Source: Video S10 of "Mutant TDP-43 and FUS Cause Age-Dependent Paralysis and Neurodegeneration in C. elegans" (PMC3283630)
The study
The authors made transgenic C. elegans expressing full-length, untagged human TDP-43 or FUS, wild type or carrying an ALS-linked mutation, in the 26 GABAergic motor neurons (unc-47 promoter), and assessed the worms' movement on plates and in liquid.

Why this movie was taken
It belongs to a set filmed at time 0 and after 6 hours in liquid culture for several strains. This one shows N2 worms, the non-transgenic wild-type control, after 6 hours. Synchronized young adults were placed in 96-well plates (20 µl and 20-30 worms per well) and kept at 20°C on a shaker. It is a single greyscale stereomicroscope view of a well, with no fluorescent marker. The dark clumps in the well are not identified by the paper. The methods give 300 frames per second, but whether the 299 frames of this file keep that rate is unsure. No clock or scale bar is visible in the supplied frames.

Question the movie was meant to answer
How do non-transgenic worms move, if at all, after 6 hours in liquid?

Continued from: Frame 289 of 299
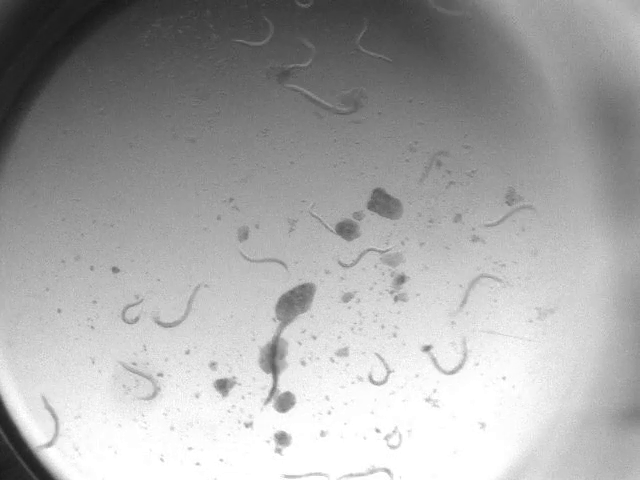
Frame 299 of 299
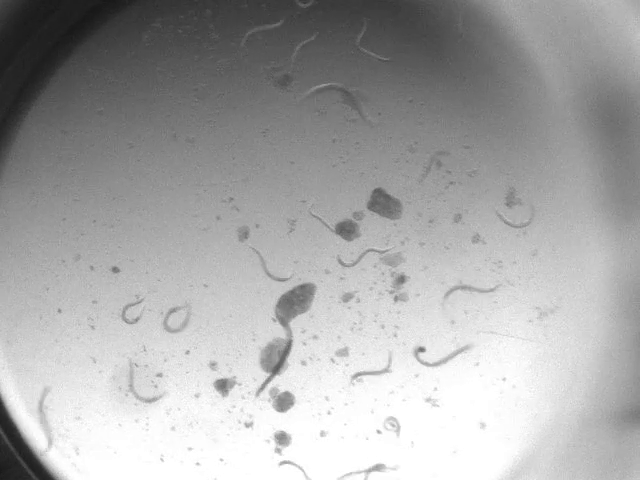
After six hours in liquid, the wild-type motor circuits of most of these animals still alternate strong bends without visible slowing. The two right-hand swimmers each complete most of a cycle in ten frames: the lower goes from U to arch and hooks back toward a U, the upper from arch to U and flattens back toward an arch, each through brief S-shapes. This again fits excitation and probable D-type inhibition exchanging sides along the body. The particle stays with the lower worm through both reversals, so it is probably attached or trapped near its tip. The large upper worm also becomes an arch as the one beside the largest upper clump becomes a U.

The large C-shaped worm closes into a ring again after several alternating strokes, so coiling can punctuate swimming. The small worm near the lower edge opens, then rewinds tightly.

The central S-shaped worm barely changes. The short straight worm lies at a slightly different angle beside its clump than at the start, and its shaft has flexed gently, so it is probably alive but sluggish. The faint curved body has not moved in this roughly ten-second clip, if 30 frames per second is right, and cannot be called a worm with confidence.

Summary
Wild-type C. elegans swims by alternating dorsal and ventral body-wall contraction. From other work, cholinergic motor neurons excite one side while GABAergic D-type neurons relax the other; neither is visible here. Throughout the 299 frames, roughly ten seconds if the file runs near 30 frames per second, many worms alternated strong bends about every 12-20 frames, or about 1.5-2.5 cycles per second. Each kept its own tempo, so two large worms drifted from bending in step (frames 183-199) to roughly opposite phase (254-275). Bends often started at one end and spread, giving brief S-shapes (frames 191-199, 246-289), and some swimmers advanced or pushed clumps (frames 59-97, 135-167).

Deep coils interrupted this swimming, often in the regular swimmers themselves. The large upper worm began as a coil, opened near frames 27-31 and then swam. The knotted worm swam until about frame 97, coiled repeatedly, and was alternating sides again from about frame 260. The large right-hand worm was tightly coiled around frames 195-213 and later swam again. The large C-shaped worm left its roughly 17-frame rhythm near frame 225, was ringed until about 251, alternated several strokes, and was ringed again at frame 299. The central S-shaped worm became sluggish, the short straight worm flexed only slightly, and a faint curved body, perhaps a carcass or debris, never moved.

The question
After six hours in liquid, most N2 worms still swim actively, with rhythmic, large bends to both sides. The movie answers how they move clearly: the regular cycles in frames 1-59 and 135-199, and the repeated reversals in frames 225-299, show it best. Movement is not uniform, since swimmers pause to coil and a few barely move.

It answers only partly whether six hours had any effect. In the companion N2 clip at time 0, regular swimmers beat about every 15-19 frames, so if both clips share a frame rate, tempo shows no obvious loss. Coils and a nearly motionless worm occur at time 0 too, so neither is specific to long swimming. The animals are not matched, the frame rate is uncertain, and ten seconds cannot separate a pause from injury or death. The clip shows no general paralysis in the control, but alone says nothing about the TDP-43 or FUS strains.

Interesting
1. Working swimmers stop to coil and then resume (1-31, 97-135, 191-225, 225-261). Other work describes swimming worms stopping to curl into an O or 6 shape, more often with age [PMC4102393]. Turning or an early change of gait could explain it. I am confident that it reverses, but unsure of the cause. Scoring the time spent coiled in the same worms at 0 and 6 hours would test for an effect of time. Silencing GABA neurons acutely would test whether release needs them; GABA mutants swim more slowly [PMC7986531], so any comparison must allow for tempo.

2. Nearly inactive worms share the well with vigorous ones. The short straight worm shifts its hooked tip slightly (199-225) and turns by about four degrees late in the clip beside an unmoving clump, which suggests it is alive, though weak currents could contribute. Wild-type worms in liquid alternate swimming with quiescence lasting minutes [PMC2834598]. Minutes-long recording followed by a touch would separate quiescence from injury or death.

3. Tempo differs between animals, from about 12 frames per cycle in the lower-left edge worm to about 20 in the worm at the small central clump. Body size, drag from clumps or fatigue could explain this. I am fairly sure of the difference. Timing isolated, size-matched worms in clean medium would test these causes.

